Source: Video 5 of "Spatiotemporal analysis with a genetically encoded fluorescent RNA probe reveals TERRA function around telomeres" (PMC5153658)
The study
The authors build a fluorescent probe for endogenous TERRA, a non-coding RNA transcribed from telomeres, and track single particles of TERRA and of the RNA-binding protein hnRNPA1 in living human osteosarcoma U2OS cells.

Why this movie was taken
It is part of the two-colour tracking of TERRA and hnRNPA1. The cells stably express iRFP-TRF1 (a telomere marker, not listed among the colours of this movie) and are transfected with the TERRA probe and SNAP-tagged hnRNPA1. Green spots are TERRA (split EGFP that is reconstituted when probes bind UUAGGG repeats); red spots are hnRNPA1 (SNAP tag labelled with TMR). Green and red overlap is displayed as yellow. The authors use how long an overlap lasts to judge whether it is accidental. The clean black background suggests spots redrawn at detected positions rather than raw camera images. Single panel, a small area inside a nucleus, 10 frames at 100 ms per frame, no printed clock. Scale bar 0.5 µm according to the video legend.

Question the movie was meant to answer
How do individual TERRA and hnRNPA1 spots move relative to each other, and do they overlap, and if so for how long?

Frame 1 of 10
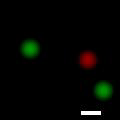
In this small patch of a U2OS nucleus, two TERRA particles and one hnRNPA1 particle are apart, so no TERRA-hnRNPA1 complex is detectable yet. TERRA is transcribed from subtelomeric promoters into the chromosome end and carries UUAGGG repeats; it can stay near telomeres or move through the nucleoplasm. U2OS cells maintain telomeres by recombination (ALT), and such cells generally make abundant TERRA. hnRNPA1 is a plentiful nuclear protein that binds UAGGG-like RNA motifs and also single-stranded telomeric DNA. Other work suggests that TERRA, by binding hnRNPA1, limits its action on telomeric DNA and so influences the RPA-to-POT1 exchange there.

The split-EGFP signal needs probes bound to the repeats, so each TERRA spot reports at least one RNA. The hnRNPA1 spot may hold one or several labelled molecules, while unlabelled endogenous protein stays invisible. The hnRNPA1 particle sits roughly 0.9 µm from the nearer TERRA and 1.5 µm from the other, too far for direct binding. Spot width reflects optics or redrawing, not particle size. Because telomeres are not shown, I can't say whether either RNA is at a chromosome end. The next 0.9 s will test whether the particles meet, and whether they stay together longer than a chance crossing would.

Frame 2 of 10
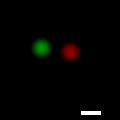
The remaining TERRA and the hnRNPA1 particle have moved closer, but they are not a complex. In 100 ms TERRA moved about 0.3 µm and hnRNPA1 about 0.5 µm, roughly halving their separation from 1.5 to 0.7 µm. One step toward each other is what random diffusion can produce and does not show attraction.

If this is the same RNA, its step is much longer than the tens of nanometres telomeres typically move in this time, so this TERRA is probably loose in the nucleoplasm rather than held at a chromosome end. The hnRNPA1 particle is mobile too, yet a free protein its size would normally diffuse fast enough to smear out within a frame, so it is probably slowed by RNA or other partners.

The TERRA that started nearer to hnRNPA1 is no longer detected. It most likely left the focal plane or this patch; bleaching or a missed detection is also possible, and nothing here indicates RNA decay.

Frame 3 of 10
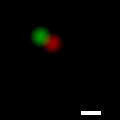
The TERRA and hnRNPA1 particles have come close enough for their signals to touch, but their centres are still about 0.33 µm apart, down from 0.7 µm. A folded RNA-protein particle is typically only tens of nanometres across, so the overlapping rims reflect optical or redrawn spot width and this is an encounter, not yet evidence of binding.

TERRA moved about 0.3 µm and hnRNPA1 about 0.5 µm, nearly the same as their previous steps. Treated as free diffusion, these steps suggest roughly 0.2 µm²/s for TERRA and 0.6 µm²/s for hnRNPA1. Other live imaging found lower averages, about 0.09 µm²/s for single TERRA particles (PMC6152429) and 0.04 µm²/s for a nuclear mRNA (PMC13197786), but two steps are too few to call these particles unusual. The repeated long step strengthens the view that this TERRA is not held at a telomere. hnRNPA1 does the closing, while TERRA moves almost at right angles to the line between them, yet two approaches in a row can still be chance. Binding would predict that their centres merge and then travel together.

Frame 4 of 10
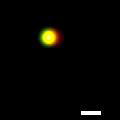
The TERRA and hnRNPA1 particles now nearly coincide, the first sign in this movie that they may form a complex. Their centres went from about 0.33 µm apart to roughly 0.13 µm, with hnRNPA1 signal still extending past one side of the TERRA signal. That offset is below the optical blur, so they could be touching, but they could also lie at different depths.

TERRA moved about 0.2 µm and hnRNPA1 about 0.15 µm, roughly a third of hnRNPA1's earlier steps. Capture by the UUAGGG repeats would slow the protein, but one short step is also ordinary diffusion.

At the mobility estimated so far, two unbound particles should drift apart again within about one or two frames, so overlap beyond that would favour binding. The brightening is an overlap marker the authors draw over TERRA for overlaps exceeding 0.2 s. It does not show that more RNA or protein has gathered, and it is their classification rather than independent evidence of binding.

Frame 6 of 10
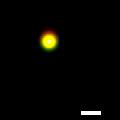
The TERRA and hnRNPA1 particles stay together through two more frames, which makes a real complex more likely than a chance crossing. Their centres are about 0.1 µm apart at both 400 and 500 ms, so the overlap is unbroken 200 ms after it began. If both had kept diffusing as freely as during the approach, they should typically have been more than half a micrometre apart by now.

The pair first almost stops: in the step to 400 ms TERRA shifts only about 0.02 µm and hnRNPA1 about 0.05 µm. In the next step TERRA moves about 0.13 µm and hnRNPA1 about 0.08 µm, in different directions, so they do not yet travel as one. hnRNPA1 signal ends up past a different side of TERRA, roughly a quarter turn round. A flexible or tumbling complex could do this, but so could localization error or two neighbours jiggling separately.

Binding alone need not slow TERRA this much, so the pair may be held by chromatin or confined in a nuclear pocket. A shared pocket could also keep unbound particles together. Without the telomere marker, I can't say whether a chromosome end is involved.

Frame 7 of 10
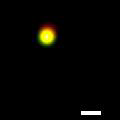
The TERRA and hnRNPA1 particles now move as a pair, which is stronger evidence for a complex than overlap alone. Between these consecutive frames both shift about 0.15 µm in nearly the same direction. Their centres stay about 0.1 µm apart, and hnRNPA1 signal still extends past roughly the same side of TERRA. Two particles diffusing independently would rarely match steps this closely, and the overlap has now lasted 300 ms without a break.

The shared step is shorter than either particle's approach steps but longer than the tens of nanometres a telomere usually moves in this time. That weakens my earlier suggestion of chromatin holding the pair and fits better with a slowed complex exploring a restricted part of the nucleoplasm. The steady offset could be real spacing along the RNA or imperfect channel alignment, though its earlier change of side argues against alignment alone. With no third particle for reference, nuclear or stage movement could also shift both together.

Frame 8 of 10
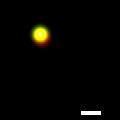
TERRA and hnRNPA1 stay together for another step, as expected of a complex that has not come apart. Their signals have now overlapped in five frames running, 400 ms after they first coincided. TERRA shifts about 0.17 µm and hnRNPA1 about 0.22 µm, so the pair is still mobile and has moved further than a telomere typically does in 100 ms.

Their steps no longer match: the directions differ by about 65 degrees, and hnRNPA1 signal now extends past nearly the opposite side of TERRA, with the centres still about 0.1 µm apart. This weakens my earlier reading of a steady offset as fixed spacing along the RNA, and constant channel misalignment cannot explain it. A flexible RNA-protein particle or localization error in each channel could produce the switch, as could two unbound neighbours in one pocket. Their relative shift of about 0.22 µm is below the half micrometre or so expected from free, independent diffusion, but not strikingly so for one step. The unbroken 400 ms of overlap is the better argument for binding, which remains unproven.

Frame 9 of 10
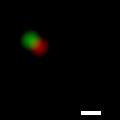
TERRA and hnRNPA1 have probably begun to come apart, so any complex may have been transient. Their centres went from about 0.1 to 0.25 µm apart in 100 ms, roughly twice the offset seen while they overlapped and more than the likely size of a compact RNA-protein particle. The remaining contact at their edges is spot width, not evidence of binding.

They did not fly apart. TERRA moved about 0.28 µm and hnRNPA1 about 0.22 µm, in directions only about 35 degrees apart, and their relative shift of about 0.16 µm is no larger than in the previous step. TERRA is back to its approach step size, while hnRNPA1 is still below its own. Binding may have ended by this frame, if it occurred, but simultaneous escape from a shared pocket would look similar, and an unusually extended TERRA or a poor localization could still leave them linked.

Counting from first to last close coincidence, the association lasted at least 400 ms and under 600 ms. That exceeds the expected chance crossing and suits brief, reversible binding. The dimmer signals only mean that the overlap marker is no longer drawn, so they do not show loss of RNA or protein.

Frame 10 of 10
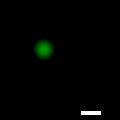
TERRA continues through the nucleoplasm without a detectable hnRNPA1 partner. It moves about 0.4 µm in 100 ms, its longest step so far. That step fits free diffusion at a few tenths of a µm²/s and supports release from whatever slowed the pair, though one step cannot prove it.

The hnRNPA1 particle is no longer detected. It may have left the focal plane or this patch, its TMR may have bleached, or detection may have failed; its loss does not show unbinding. The evidence for separation is therefore the previous frame alone. TERRA has turned back to about 0.15 µm from hnRNPA1's last position, so re-encounter or continued association with a now-dark protein can't be excluded, and unlabelled hnRNPA1 could be bound throughout.

The whole sequence, approach, 400 to under 600 ms of overlap with some shared motion, then probable separation, suits brief, reversible binding. One event without the telomere marker can't rule out shared confinement or place this at a chromosome end; many dwell times would be needed.

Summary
TERRA, transcribed into the chromosome end, carries UUAGGG repeats that hnRNPA1 can bind. Other work suggests that this binding limits hnRNPA1's action on telomeric DNA. Here one mobile TERRA particle and one hnRNPA1 particle start about 1.5 µm apart (0 ms). A second TERRA is lost from detection by 100 ms. The remaining pair approaches in steps of roughly 0.3 µm (TERRA) and 0.5 µm (hnRNPA1) per 100 ms, as diffusion could produce, and their edges touch at 200 ms with centres 0.33 µm apart. Their centres come within about 0.13 µm at 300 ms and stay 0.10 to 0.13 µm apart in every frame to 700 ms. During this time both take shorter steps, almost stopping at 400 ms, and between 500 and 600 ms they shift nearly together. By 800 ms they are about 0.25 µm apart, though still moving in broadly similar directions. At 900 ms only TERRA is detected, after its longest step. Brief, reversible binding explains this best, but shared confinement remains possible.

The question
The movie answers partly. It shows clearly that the two particles approach separately (frames 1-3) and overlap without a break (frames 4-8); they probably begin to separate in frame 9. The close overlap lasts at least 400 ms and under 600 ms; edge contact in frames 3 and 9 is not counted. At the approach mobility, a chance crossing should last one or two frames, so the duration and the paired step into frame 7 favour an interaction. The steps into frames 6 and 8 are not matched, however. Binding itself is not proven, because depth is unresolved and a common pocket could hold unbound neighbours. The brightening in frames 4-8 is the authors' marker for overlaps exceeding 0.2 s, not independent evidence. One event gives no typical dwell time, and frame 10 cannot confirm separation because hnRNPA1 is undetected.

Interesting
1. Both particles slow while together, most strongly just after they meet, and their steps lengthen again toward separation (TERRA about 0.02, 0.13, 0.14 and 0.17 µm while together, then 0.28 and 0.40 µm). The pair may pause on chromatin or in a pocket, since one added protein should barely slow a large RNA. Confidence is low to moderate, given so few steps. Comparing many tracks before, during and after overlap, with TRF1 imaged, would test whether pauses occur at telomeres.

2. hnRNPA1 signal changes sides of TERRA between frames 5 and 6 and again between frames 7 and 8, while the offset stays near 0.1 µm. A flexible or tumbling complex could do this, but so could localization error; confidence is low. Faster three-dimensional tracking, with a doubly labelled control particle to measure error, would separate them.

3. hnRNPA1 is already a discrete, slow particle before the encounter. It probably arrives bound to other RNA or protein, so TERRA may meet assembled particles rather than free protein. Confidence is moderate. RNA-binding mutants and transcription inhibition should speed up hnRNPA1 if RNA slows it; the mutants should also shorten overlaps if direct RNA binding sustains them.

